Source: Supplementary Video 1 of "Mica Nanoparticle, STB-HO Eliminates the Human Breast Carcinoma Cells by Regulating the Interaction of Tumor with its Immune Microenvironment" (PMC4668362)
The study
The authors test what STB-HO, an aluminosilicate mineral preparation, does to human cancer cells, mainly the MCF-7 breast carcinoma line, in culture and as grafts in mice, and to immune cells. Other cancer lines, including the prostate lines DU145 and PC3, are used for comparison.

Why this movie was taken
It belongs to the cell culture part, where STB-HO is added directly to the medium of cancer cells. It shows human prostate cancer cells after STB-HO was added; which prostate line and what dose are not stated for the movie. Time-lapse photographs from a live-imaging system were combined into one movie. It is a single greyscale transmitted-light field that looks like phase contrast, with no fluorescent marker, no labels and no untreated panel. The file has 191 frames, about 119 of them distinct, so some are repeats. No clock or scale bar is visible in the frames supplied, and frame interval and total duration are not given.

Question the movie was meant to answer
How do the cancer cells and the added particles interact over time, if at all?

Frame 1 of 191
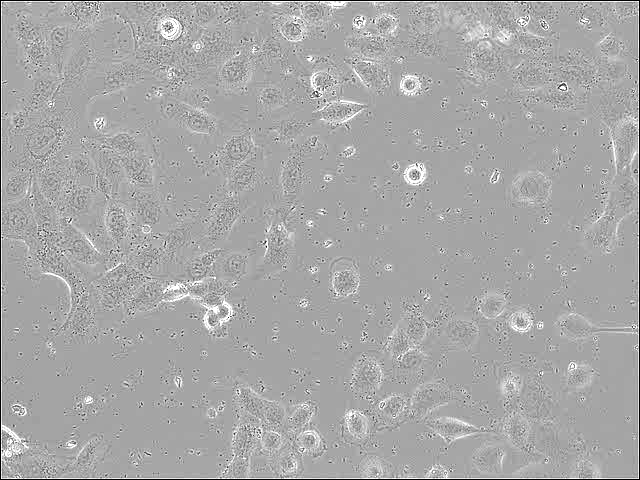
These are prostate carcinoma cells, epithelial in origin, living attached to the dish and sharing it with settled mineral. Such cells normally spread through integrin adhesions, crawl by pushing out actin-driven lamellipodia and pulling in the rear, and round up to divide. Many carcinoma cells can also engulf particles through phagocytosis-like uptake or macropinocytosis, although they are not professional phagocytes. The movie tests whether they ignore STB-HO, gather it on their surface or take it in, and whether contact harms them.

At the start, most cells are alive-looking and well spread: they form a loose, flat sheet on one side, with scattered individuals and small groups elsewhere. One isolated cell carries a thin, fan-like lamella on one side and another a long, narrow process, so the population is probably motile. A few round, highly refractile cells could be in mitosis, poorly attached or dying; one frame cannot separate these.

Fine specks, probably mostly STB-HO aggregates with some cell debris, litter the bare substrate between cells, which gives a baseline for any later clearing. Many cells also look granular, but phase contrast cannot tell adhering particles from internalised ones or from the cells' own organelles.

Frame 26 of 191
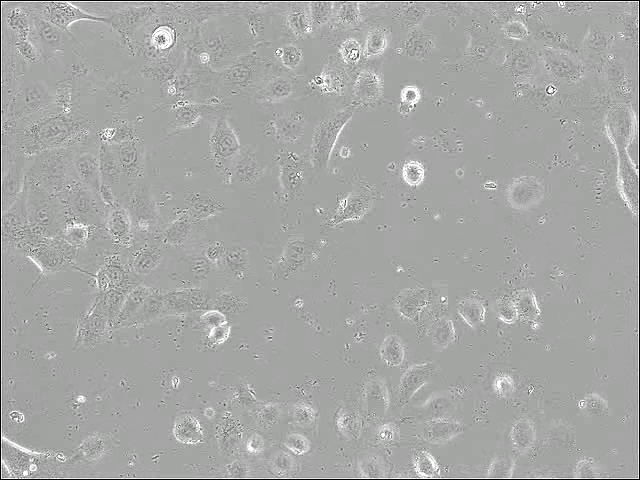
The cells are actively crawling, which confirms the motility guessed at first, and their paths keep bringing them into contact with settled mineral. The isolated cell with the fan-like lamella travels toward the upper sheet, then elongates, with refractile granules now conspicuous over its body. It has probably swept up STB-HO as it moved, but adhesion and uptake still cannot be told apart. The cell with the long process withdraws it early, rounds partly and crawls to a round neighbour, consistent with actomyosin contraction pulling in a released tail.

At the sheet's curved margin, neighbouring cells pull apart and the bridge between them thins to a fine strand. Next to it, one cell rounds abruptly into bright, double-lobed form, then becomes less refractile; division or contraction could explain this.

Specks look sparser between cells, suggesting gathering, though video compression may hide faint ones. Two round refractile cells stay rounded and nearly stationary while others travel, so poor attachment or death is possible. Widespread cell death is not evident.

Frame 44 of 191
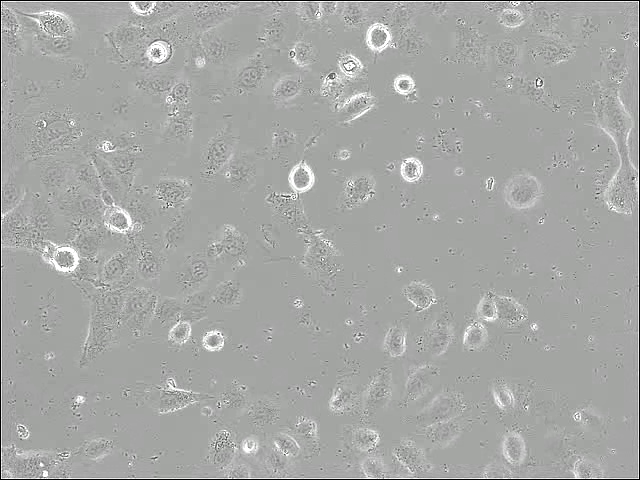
Mineral is now travelling with a cell, so it must be held by that cell rather than lying on the dish. In the middle of the field, a flat cell carries a cluster of dark aggregates at its rear edge as it crawls, and the cluster keeps pace with it throughout. Adhesion with rearward dragging by actin flow would explain this, though partial uptake remains possible.

The isolated granular cell stretches a long tail to the neighbour below, then withdraws it, probably by actomyosin contraction.

The double-lobed cell at the margin loses its last refractility and its two bodies merge into the flat sheet, as respreading daughters would, which favours division over simple contraction. Below the sheet, two bodies paired since the start flatten, move apart and round up separately. Late in the interval, several spread cells round up within a few frames, including a spindle-shaped one that leaves a thin tail attached. Mitotic rounding fits, but detachment or injury is not excluded. Rounding alone does not mean death: a round granular cell near the bottom flattens and extends processes. No cell visibly breaks up.

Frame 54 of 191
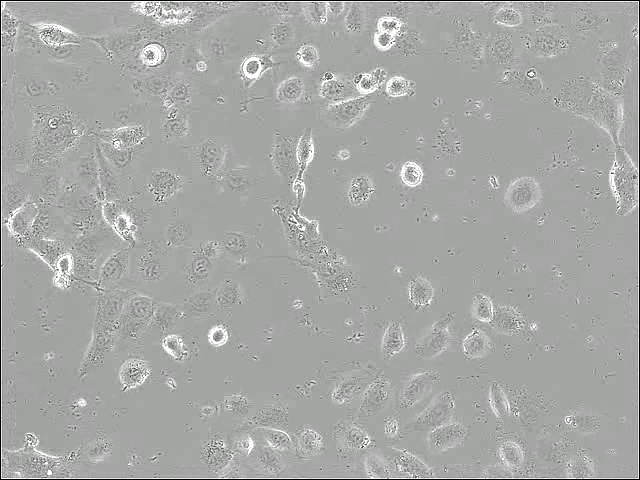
Several cells that rounded up now appear to be dividing, which favours mitosis over injury for much of the earlier rounding. The spindle-shaped cell that left a thin tail stays round at first, then lengthens along that tail and pinches into an upper body and a lower one lying against the granular cells, joined by a narrow bridge with a knob on it. This fits cytokinesis, with daughters respreading along the mother's old adhesion axis; in other cells, retraction fibres preserve that axis during mitosis. At the sheet margin a round cell likewise becomes two separating bodies with a process between them, and a large round cell near the upper edge becomes a tight pair. Without labelled chromosomes, division remains an inference.

Mineral contact has not visibly blocked division or crawling. The granular cells in the middle keep their dark aggregates as they shift into a line. By contrast, a cell below the sheet retracts and rounds while a refractile particle at its edge stays behind, so not every contact holds. Two isolated round cells remain unchanged.

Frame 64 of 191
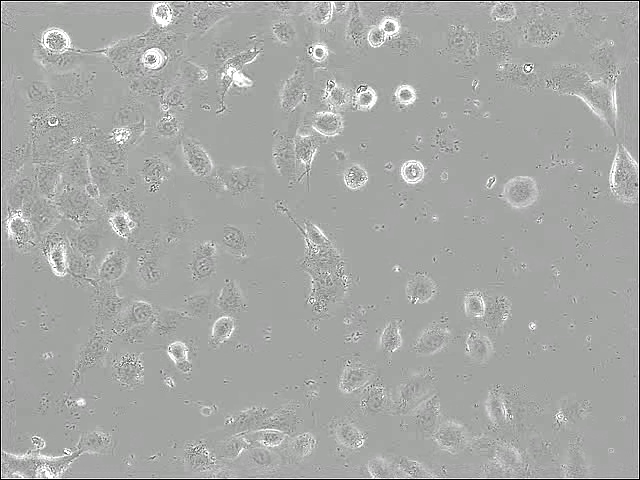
The cells are breaking their links with one another and reshaping, while most mineral in contact with them stays attached. In the middle, the upper daughter draws the knob on the bridge up into itself, the bridge thins to a thread and disappears, and the cell is left spread with short tails. The lower daughter stays behind as a smooth body with one taut, bright edge, pressed against the granular cells. Two separate cells therefore remain, as completed division would leave. The tight pair near the upper edge also stays as two bodies and moves slightly apart.

Two rounded cells near that pair carry dark aggregates at their edges throughout, so attachment survives shape change, whereas a speck patch no cell reaches stays on the dish. Below the sheet, a granular round cell flattens with its granules, and a bright round one becomes oval and less refractile, so rounding can reverse. One upper cell instead collapses from round into a crumpled, very refractile mass with thin processes: violent contraction or possible injury, unresolved here.

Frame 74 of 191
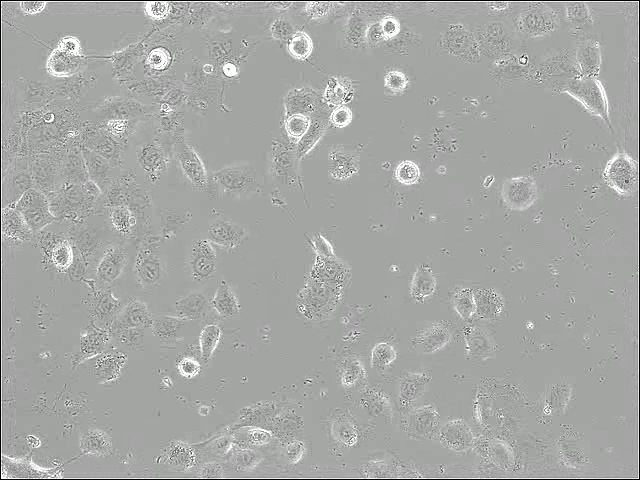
The tumour cells are handling mineral at their surface, and one aggregate now changes hands. Of the two neighbours carrying dark aggregates, the round one slides down and away, while its conspicuous particle is drawn between them and ends up on the granular cell. That particle was therefore probably surface-bound, held by whichever cell gripped it more strongly; smaller granules could still be internalised. In the middle, the granular cells pull in a long process but leave the clump at its tip on the dish, another contact that fails.

The crumpled upper cell condenses stepwise into a small, intensely refractile ball, leaving a thin thread behind. Dying and extreme contraction look alike at this stage without a death marker, and particles as the cause cannot be shown. Elsewhere rounding still reverses: a granular round cell flattens with its granules, and one of the tight pair loses refractility and spreads, as a daughter would. A round cell at the upper sheet becomes two unequal bodies, possibly dividing.

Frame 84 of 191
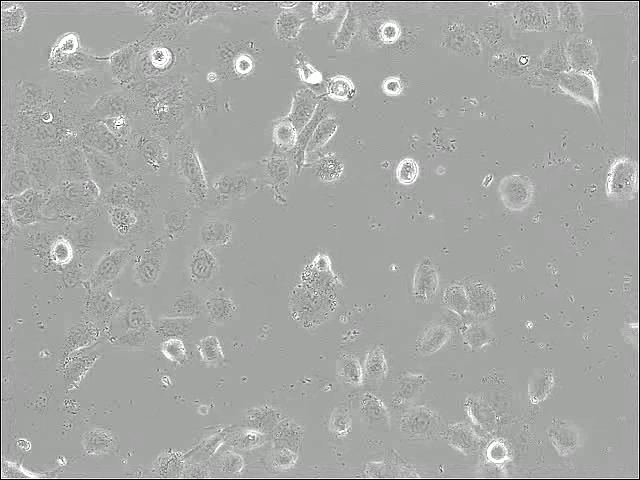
The tumour cells keep cycling between rounding and spreading while their mineral stays with them. In the upper cluster, two round cells resting on flat neighbours lose refractility. One lengthens into a flat oval, probably by rebuilding adhesions, so this rounding was again reversible. Near the lower edge a spread cell rounds up and brightens, which could be mitotic entry.

The clearest change is another round upper cell: it bulges into two lobes, draws out into a curved, sausage-like body, slides down against the aggregate-bearing round cell and contracts into a crumpled refractile mass. Two separating daughters are not seen, so strong contraction or injury fits better than division. This change begins before contact with that carrier, so contact did not trigger it. The earlier condensed cell swells again to about 1.4 times its smallest diameter and regains a grey centre inside its bright rim, which argues for recovery and against death, although it has not respread.

The carrier keeps a dark aggregate at its rim and the middle cells keep their granules. A flat upper cell extends its lower end onto the clump the granular cells abandoned, while the uncontacted speck patch stays put.

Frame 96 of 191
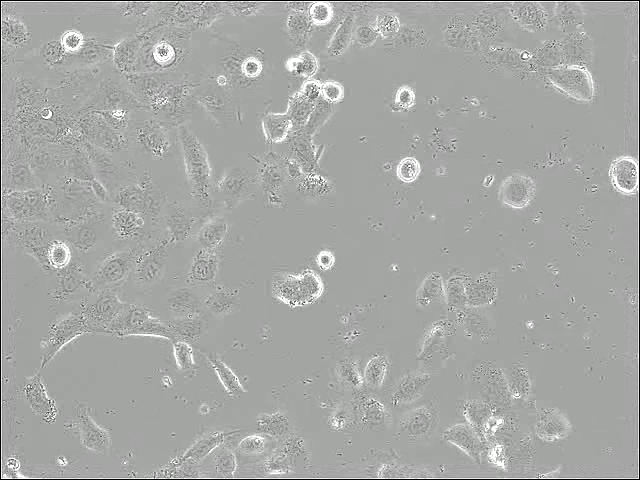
The tumour cells shift toward contraction here, and their mineral contracts with them. In the middle, the small upper cell, probably the lower daughter of the earlier spindle, rounds and lets go of the granular pair. The granular mass then shrinks abruptly into a compact refractile body, its dark granules crowded together rather than shed. Actomyosin contraction after adhesion loss would explain this, but mitotic rounding or injury is not excluded.

At the sheet's lower margin, the edge snaps into smooth, bright concave arcs while a granular cell moves away on a long thread. The cells there are probably under tension between remaining anchors; in other epithelia, such arcs often contain actin cables.

The round cell near the lower edge becomes two irregular bodies, supporting the mitotic entry suspected earlier. In the upper cluster, the aggregate-bearing carrier becomes a smooth sphere on its flat neighbours and two round bodies then appear, possibly by division. Its aggregate drops out of view at the rim. The crumpled cell pulls away with dark material, but it had carried a small particle of its own, so a second handover cannot be claimed. Another round cell at the top flattens, so rounding remains reversible.

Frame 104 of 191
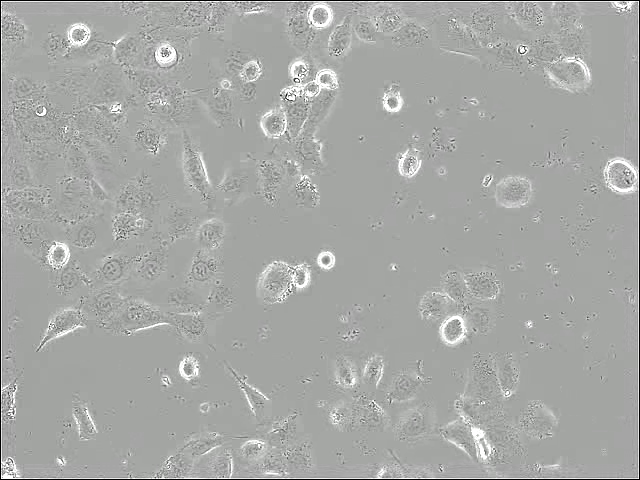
The contraction of the granular mass in the middle proves reversible, arguing against lethal injury there. Within a few frames it spreads into a flatter cell, and a smaller round body separates beside it. They are probably the earlier granular pair, though division cannot be excluded. Dark granules collect where the bodies meet and are not visibly shed, so the mineral stays held through contraction and respreading.

Along the sheet's lower margin, tension appears to be released: the long thread disappears, one corner cell recoils into a tailed spindle, and the cell hanging below the arc detaches and rounds abruptly. Another spread cell, below a small group, rounds just as fast; mitotic entry or adhesion loss would fit.

In the upper cluster, the two round bodies briefly crumple into a beaded refractile mass. One is a smooth round cell again by the end and the other a smaller body beside dark material, so an unequal division remains possible. Near the lower edge, the two bodies become one elongated refractile mass, weakening my division reading there.

One of the isolated cells that has stayed round since the start now sends a thin process toward the nearby speck patch, which is not yet touched.

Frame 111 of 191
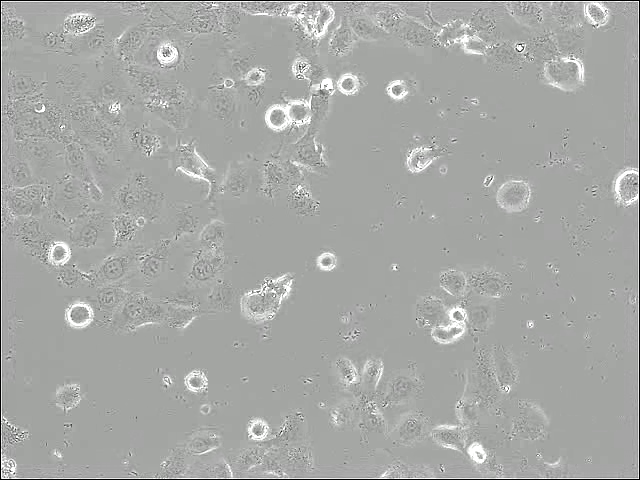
A tumour cell now reaches out to mineral, the clearest interaction so far. The isolated cell that had stayed round and nearly still since the start stretches a process to the undisturbed speck patch, and by the end its thin leading edge lies over much of the patch. Specks there are already fewer and crowd along the advancing edge. Lamellipodial spreading with particle adhesion would do this, and engulfment could follow. It also shows that a long-rounded cell can be alive and responsive.

Elsewhere a wave of rounding passes through cells with and without visible mineral, so contact alone does not explain it. The tailed corner cell below the sheet pulls in its tail and becomes a smooth sphere; the spindle nearer the lower edge rounds even sooner. In the upper cluster, a flat cell narrows along taut edges, then balls up beside its round neighbour, so that tight pair comes from retraction, not division. The round cell below the small group becomes two unequal bodies, probably by cytokinesis, though blebbing remains possible.

In the middle, the smaller body elongates against its partner while dark granules stay along their contact. A second speck patch, farther out, is untouched.

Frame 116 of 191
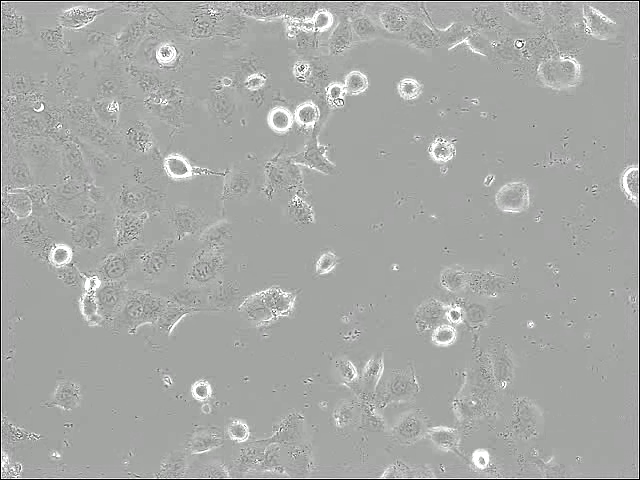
The isolated tumour cell completes its pick-up of mineral: within a few frames it pulls itself onto the speck patch and rounds up where the patch lay, and dark particles now bead its rim while most of the specks are gone from the dish. This movement, from contact to covering to gathering, is what phagocytosis-like uptake would look like, but whether the particles lie inside or only on the surface cannot be seen. A second speck patch that no cell touches stays put, so specks do not vanish by themselves at this rate.

Other cells keep exchanging adhesion for contraction in both directions. A cell at the sheet's edge, just spread along taut bright margins, snaps into a smooth round body but remains tethered by a thin tail, probably by actomyosin contraction or mitotic entry. The sphere at the sheet's corner abruptly becomes two irregular bodies, fitting the suspected mitosis, though their unequal shapes leave blebbing open. Two cells along the top lengthen and flatten, and the isolated round cell beside the middle pair becomes lemon-shaped.

That middle pair pulls in its pointed end and settles into one flatter outline rimmed with dark granules, so its mineral is again retained.

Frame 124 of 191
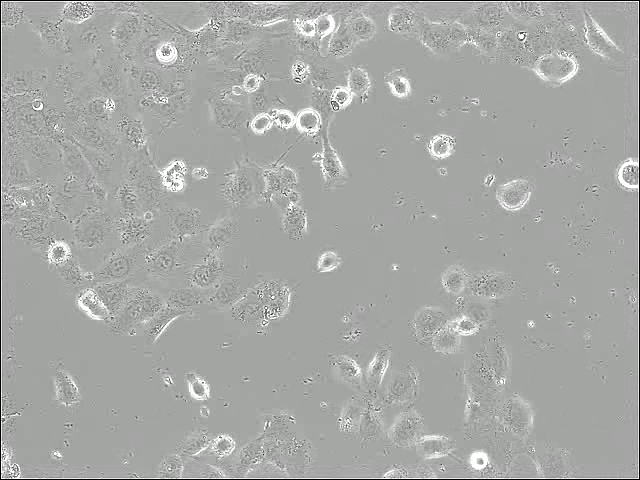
Cell fates diverge here: one cell appears to break up while others probably divide or respread. The smooth, tethered cell at the sheet's edge pinches into two unequal lobes, bursts into several refractile lobes as its tail breaks into beads, then gathers into a knobbly mass with a small separate body. This resembles apoptotic blebbing driven by cortical contraction, though it is unproven without a death marker. It carried no conspicuous aggregate beforehand, so the movie does not tie this to mineral.

In the upper cluster, one of the tight round pair becomes two similar-sized bodies, fitting cytokinesis. The unequal bodies below the small group lose refractility and flatten, strengthening the division reading over injury. At the sheet's corner, the two bodies instead become one elongated refractile body, weakening my division reading.

The middle pair spreads flat against the sheet with its dark granules, and the upper carrier keeps its aggregate, so holding mineral still permits readhesion. The uncontacted patch remains.

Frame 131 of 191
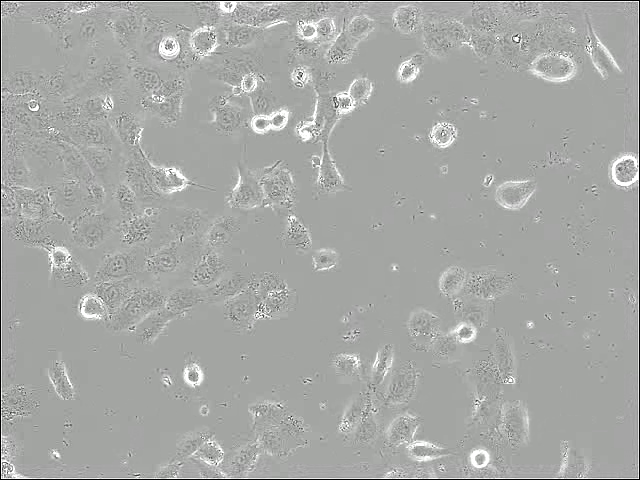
The tumour cells show that even violent blebbing can be reversible. The knobbly cell at the sheet's edge elongates, respreads as a flat body and anchors itself with a long tail toward the sheet and a thin process on the opposite side. Its small companion body disappears beside it, probably reabsorbed. This corrects my apoptosis reading: it was more likely cortical contraction during failed adhesion, followed by rebuilt attachments.

In the upper cluster, the right-hand round cell draws out into a curved arm reaching toward its neighbours, then collapses into a crumpled mass on a thin strand, so its fate is open. The other two bodies deform together, briefly share one outline and end as a tight dumbbell, leaving complete division uncertain.

Elsewhere a flat cell in the upper sheet rounds up, while the small isolated lemon-shaped cell flattens. The carrier keeps its aggregate and the granular pair against the sheet keeps its granules, but the strongest shape changes again occur in cells without conspicuous mineral. The uncontacted patch remains.

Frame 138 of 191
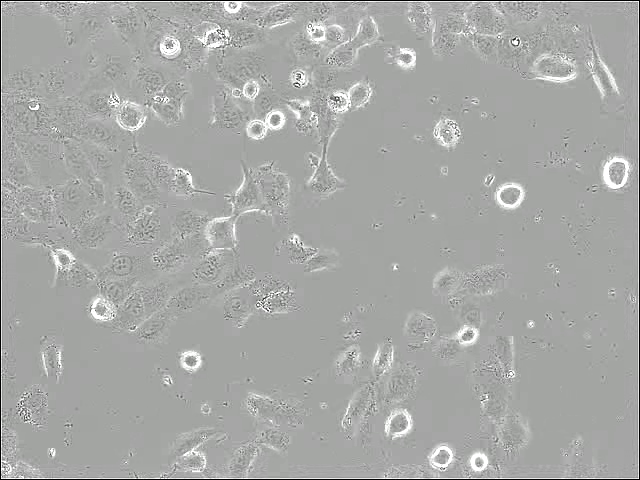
The tumour cells re-knit the sheet's edge while others let go and round up. The cell that blebbed and respread loses its refractility and flattens into the margin, confirming that it survived. Its thin process lengthens until it almost reaches the flat pair opposite, then shortens, as a probing protrusion would. Below, a sheet cell joins that pair, and within a few frames its edges snap into bright concave arcs, so the new bridge is probably under actomyosin tension.

Just above, a stretched margin cell pulls into a ball on a thin tail. A pear-shaped isolated cell and a spindle near the lower edge also become smooth spheres; mitotic entry or adhesion loss fits. The dumbbell in the upper cluster separates into two similar round cells, favouring completed division, while the crumpled mass beside it loosens and dims.

The carrier keeps its aggregate, the granular pair keeps its granules and the uncontacted patch stays, so neither contact nor retention visibly dictates fate.

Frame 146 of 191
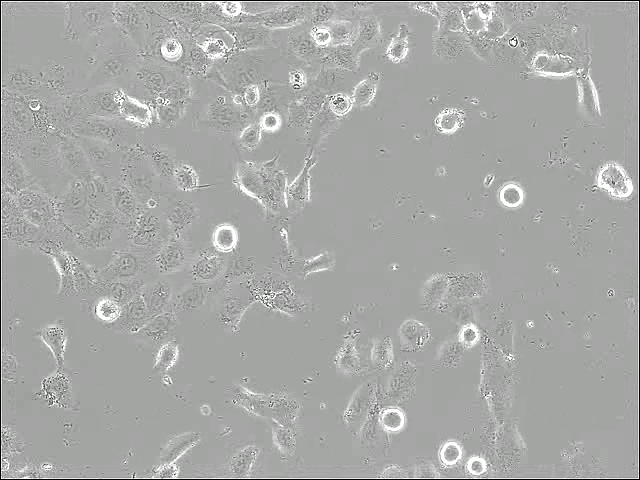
The tension inferred in the new bridge resolves by failure: the bridging cell lets go of the flat pair, recoils into an angular body, then becomes a smooth sphere while remaining beside the sheet. Released adhesions and actomyosin contraction probably drive this, though mitotic entry could too. The flat pair is not left isolated, because the tailed cell hanging from the upper cluster swings across and abuts it, and taut bright edges appear along their contact.

The upper carrier's aggregate, until now pressed against the rim, moves inward and comes to lie over the cell body with an unbroken rim outside it. Engulfment would produce this, but so would actin flow drawing the particle onto the cell's upper surface. In the same cluster, the crumpled mass flattens beside its neighbours, settling its open fate as recovery, and one of the two similar round cells dims and elongates, as a respreading daughter would.

The granular pair contracts into concave edges, crowding its dark granules without visible shedding. Below the sheet, an isolated round cell crawls and stretches until its tip meets the refractile particle left behind there earlier, but so far this shows contact only, not capture. The uncontacted patch remains.

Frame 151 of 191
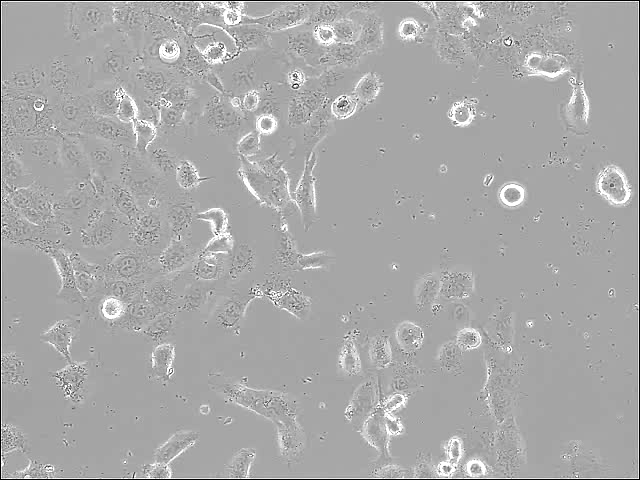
A tumour cell captures a settled particle here while several others probably divide. The refractile particle below the sheet, fixed in place for most of the movie, turns and is pulled to the side of the cell that had just touched it, then stays on that cell's edge as the cell spreads. Adhesion followed by retraction of the contacting edge would do this; uptake is not shown.

The sphere left beside the sheet by the failed bridge splits into two similar-sized bodies, then spreads as two crescents with taut edges. This corrects my emphasis on recoil: loss of the bridge was probably mitotic rounding. A sphere among flat cells near the lower edge constricts into a dumbbell, then becomes two bodies; another beside it becomes two smaller, somewhat unequal ones. An elongated refractile cell in the upper sheet also separates into two bodies linked by a thin connection, as late cytokinesis would. Without chromosome labels, blebbing remains possible, especially for the unequal pair.

Elsewhere, an upright cell near the top rounds abruptly with particles at its margin. The upper carrier's aggregate stays over its body, and the granular pair keeps its granules as it narrows. The uncontacted patch stays, so division proceeds with mineral present.

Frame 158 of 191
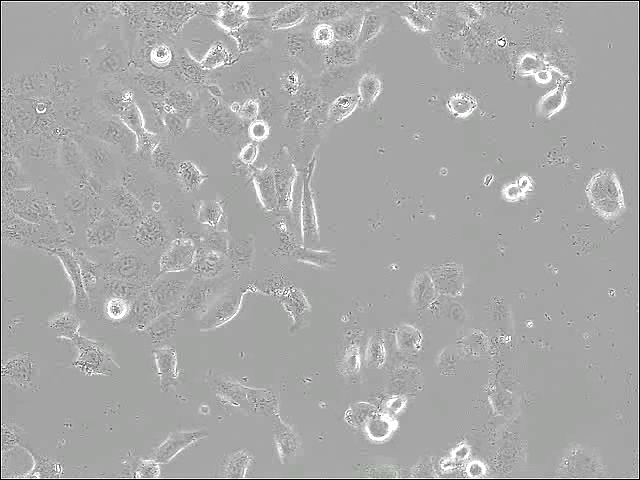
The tumour cells complete some divisions and respread while others let go. The two crescents beside the sheet lose refractility and flatten into its margin, strengthening the reading that they were daughters. By contrast, the smooth isolated sphere, standing on bare substrate, abruptly becomes two irregular, angular bodies that twist together and settle as an unequal, refractile pair. Cytokinesis with failed spreading is plausible, but blebbing or injury remains open; the nearby refractile particle never moves, so there is no sign that this cell captured it.

Near the lower edge, a long flat cell retracts into a large sphere within a frame or two, too fast for its cause to be read. In the outer pair near the upper edge, one cell shrinks into a small bright sphere and slides toward its hanging neighbour. Spreading continues too: the large isolated granular cell flattens and broadens with its granules, and a round cell near the top elongates against its neighbours. The uncontacted patch remains in place.

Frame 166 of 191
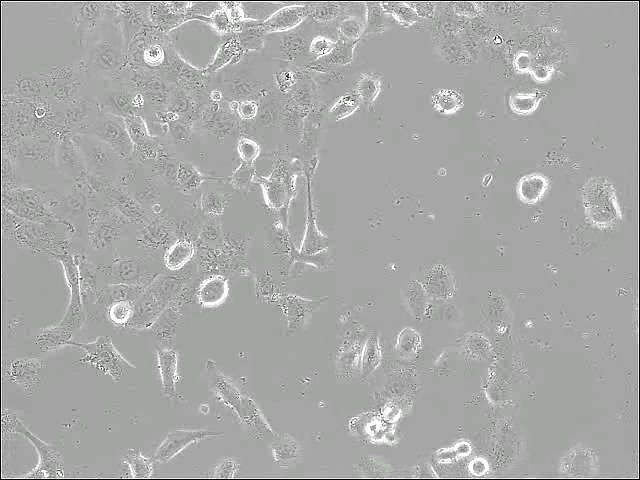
The tumour cells again show that a two-bodied shape need not end in two cells. The unequal pair on bare substrate merges within a few frames into one bean-shaped outline, then relaxes into a single broad, round cell. After the long, smooth spherical phase and the two bodies of similar size that first appeared, failed cytokinesis with the furrow drawn back is the likelier reading, although a large bleb pulled back in is possible; without a nuclear marker a second nucleus cannot be seen. The neighbouring refractile particle again stays put.

At the sheet's lower margin, the arched cell loses its hold on the granular cell, pulls in a short tail and becomes a refractile oval; a sheet cell just above rounds too. Adhesion loss fits the first, mitotic entry either. The granular cell respreads with its granules. Near the upper edge, the hanging cell shortens and rounds.

The large sphere near the lower edge breaks into several uneven lobes, so blebbing, abnormal division or injury remain open. The isolated round cell moves slightly with the particles it gathered still beading its rim, while the uncontacted patch stays.

